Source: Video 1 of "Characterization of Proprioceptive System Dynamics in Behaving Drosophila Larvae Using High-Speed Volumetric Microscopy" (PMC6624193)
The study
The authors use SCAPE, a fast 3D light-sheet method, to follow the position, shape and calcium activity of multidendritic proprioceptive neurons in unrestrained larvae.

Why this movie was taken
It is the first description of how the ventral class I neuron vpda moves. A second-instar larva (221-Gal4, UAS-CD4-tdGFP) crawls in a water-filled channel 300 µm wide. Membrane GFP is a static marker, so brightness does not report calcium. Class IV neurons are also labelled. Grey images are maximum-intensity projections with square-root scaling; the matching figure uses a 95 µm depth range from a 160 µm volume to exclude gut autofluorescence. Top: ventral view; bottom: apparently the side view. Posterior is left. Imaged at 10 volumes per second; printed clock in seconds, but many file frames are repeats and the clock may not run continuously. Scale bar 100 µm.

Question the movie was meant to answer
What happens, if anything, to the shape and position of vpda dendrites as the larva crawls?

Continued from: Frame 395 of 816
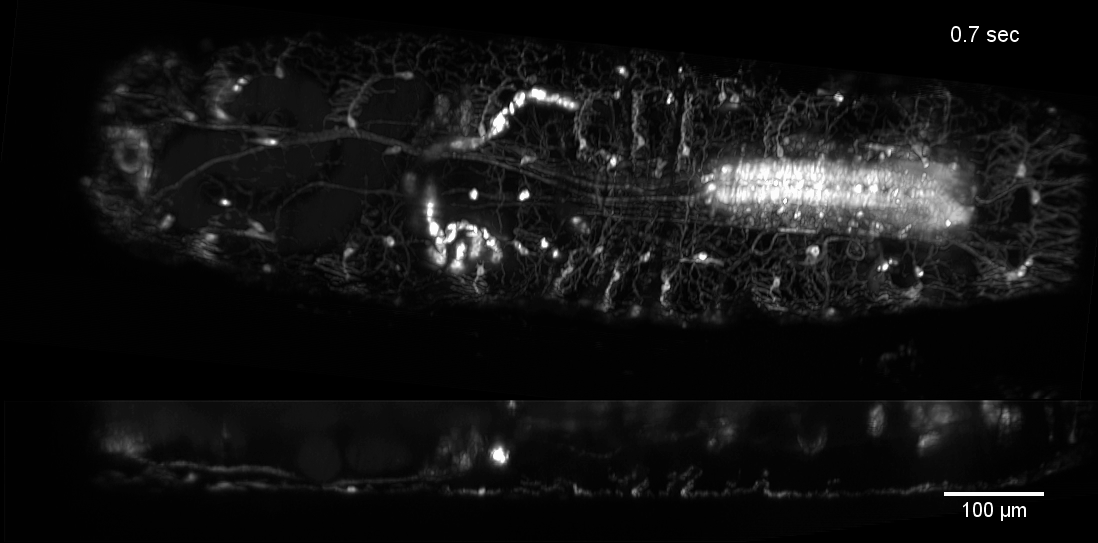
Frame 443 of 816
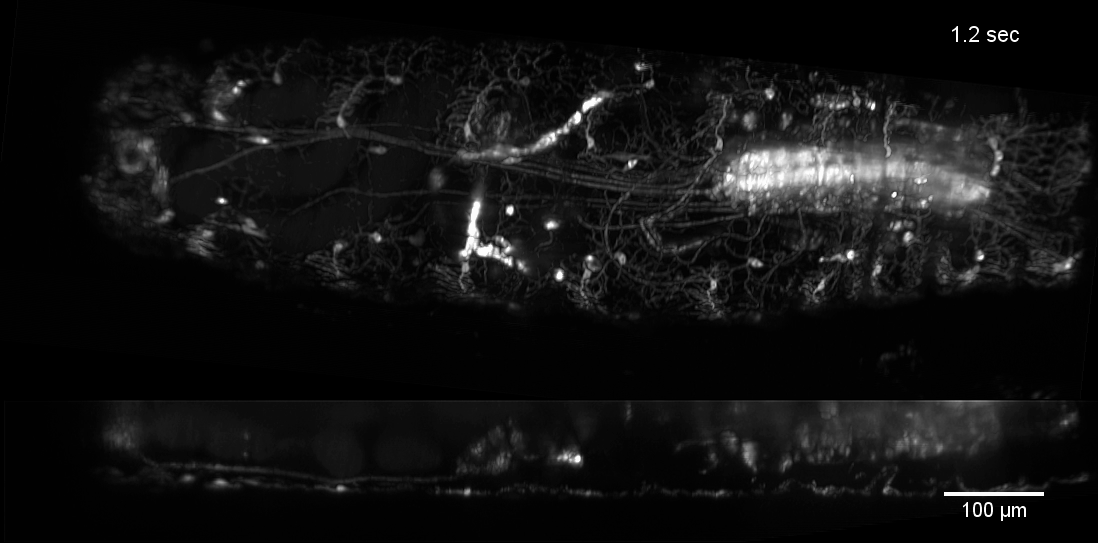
The larva's contraction moves from behind the ventral nerve cord into the segments flanking it, and the vpda cells there now fold. On one side, a pair of somata closes from about 95 to 55 µm by 0.9–1.0 s, then rides forward together; the leading cell has travelled about 110 µm by 1.2 s, its arbor still a narrow band. The next soma ahead moves forward too, by about 65 µm. Behind, the previously folded pair reopens from about 50 to over 100 µm, and its rear cell ends by slipping slightly tailward, as relengthening predicts. The front cell's arbor widens again by 1.0 s, once the interval behind it is restored, though the one ahead is still closed.

The cord slips back about 10 µm by 1.0 s, then advances about 30 µm. Its middle loses its paired pattern as the folds pass alongside, then its rear regains it, probably a passing tilt or bend exaggerated by depth cropping. Nerves behind it bow into loops and a broad hook, again showing slack.

The beaded tubes uncrumple and straighten, advancing about 30–40 µm mostly after 1.0 s. Neurons ahead of the cord start forward just before this, at 0.9–1.0 s, while the tail barely moves. This order favours an initial pull from the anterior over a tail push, though the head is out of view.

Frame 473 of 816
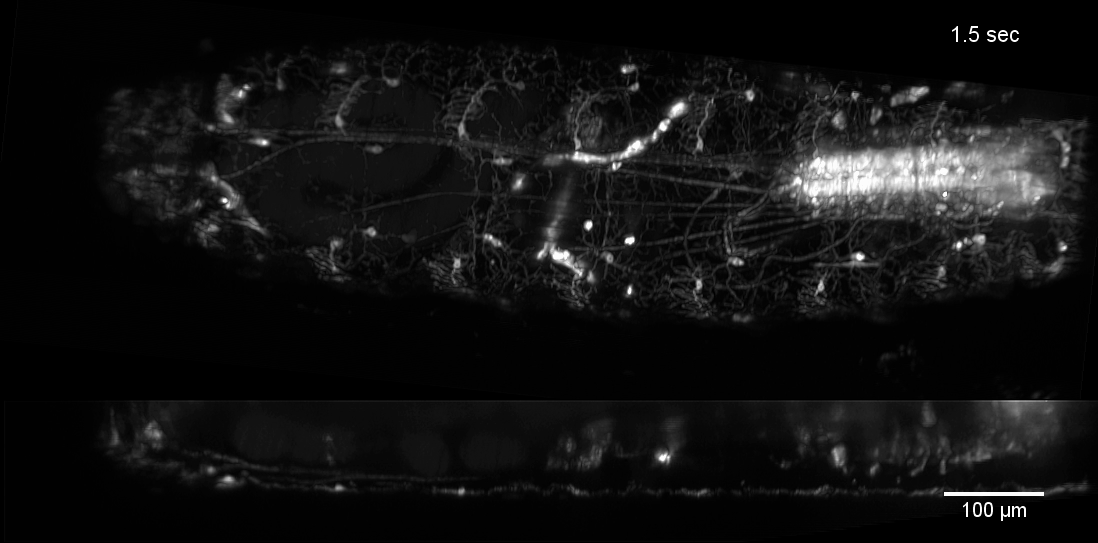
The larva is finishing this stride as its last folded segments in view relengthen beside the ventral nerve cord, and vpda cells reopen together on both sides. On one side, a pair of somata separates steadily from about 55 to 120 µm by 1.5 s, as the front cell rides forward and its neighbour ends near where it began. Their arbors widen as spacing grows, with no clear delay, again favouring passive unfolding. vpda cells just behind the cord slip about 15–20 µm tailward, beginning before the tail contracts, while mid-abdominal ones stay spread and nearly still.

The next stride starts inside the animal. The cord's rear end advances about 65–70 µm at a fairly steady rate, and the beaded tubes gain about 80 µm, speeding up late. A smooth tube inside the tail moves about 70 µm, while the tail's outer edge gains only about 15–25 µm, all after 1.3 s, and lifts toward nearly stationary neurons. This fits an anterior pull later joined by tail contraction. Some nerves straighten while a hook and arcs persist, so slack remains. The cord's paired pattern sharpens, probably as it levels.

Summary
The larva crawls forward by passing muscle contraction segment by segment from tail toward the head, which lies outside the field, and its ventral vpda neurons are folded, carried and reopened by the body wall. The wave under way at 0.0 s crosses the abdomen, reaches the segments flanking the ventral nerve cord by about 1 s and has passed those in view near 1.5 s. The tail starts a second wave at about 1.3–1.5 s; this runs to about 3.7 s. A third starts near 3.5–3.7 s and is last seen behind the cord at 5.0 s, unfinished. In each segment, neighbouring vpda somata close from about 95–125 to 50–60 µm, ride forward and then separate, and their arbors narrow and fan out in step. The gut-associated tubes and cord move on a different schedule from the wall, while nerves bend into slack arcs. The slower replay restarts at 0.0 s with the same images, so it adds temporal detail but no new strides.

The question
The movie answers this clearly for gross shape and position. The comb of side branches folds as the segment shortens, its width falling to about half or less, while the main branch across the body axis stays about 50 µm long, as reported for this neuron (PMC7837678). Followed through a whole stride, a vpda soma rides about 160–190 µm forward, then slips back 30–50 µm, a net step of about 130–150 µm, more than one segment. Frame 169 (repeated at 329) shows narrow posterior arbors beside spread anterior ones; frame 205 (repeated at 473) shows posterior arbors reopened; frame 273 shows folding recurring, with inward bumps in the side view. Frames 395–473 follow individual cells through the sequence. Folding shows no clear lag behind the wall, so it is probably passive. Branch-level strain, faster movements and full 3D shape remain unresolved. The static label cannot show activity; in a companion movie of the study, the GCaMP6f signal usually rises as a neuron's distance to its posterior neighbour shrinks.

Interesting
1. The viscera slide about 120–150 µm tailward as a wave reaches them, then start forward before the tail's outer edge does (3.5 s; 0.9–1.2 s in the replay). In the first stride, neurons ahead of the cord advance at 0.9–1.0 s, so the extending anterior body may pull the organs first. The timing is fairly secure, the cause is not. Test: co-image labelled gut and muscle calcium with the head in view, then loosen anterior gut attachments.

2. Nerves keep loops while the cord slips relative to the wall, and slack differs among them. This could protect axons from stretch. Slack is clear; protection is a guess. Test: trace nerves in 3D, measure path length through a stride, and image axonal damage in larvae with shortened or stiffened nerves.

3. An arbor narrows when the interval behind its soma closes, while the one ahead is still open (0.3 s; 2.3 s), and in the first stride it reopens when the interval behind does (1.0 s). Each vpda may thus report shortening on its posterior side. Confidence is moderate, from three cells. Test: measure side-branch bending and calcium together while silencing muscles in one segment.

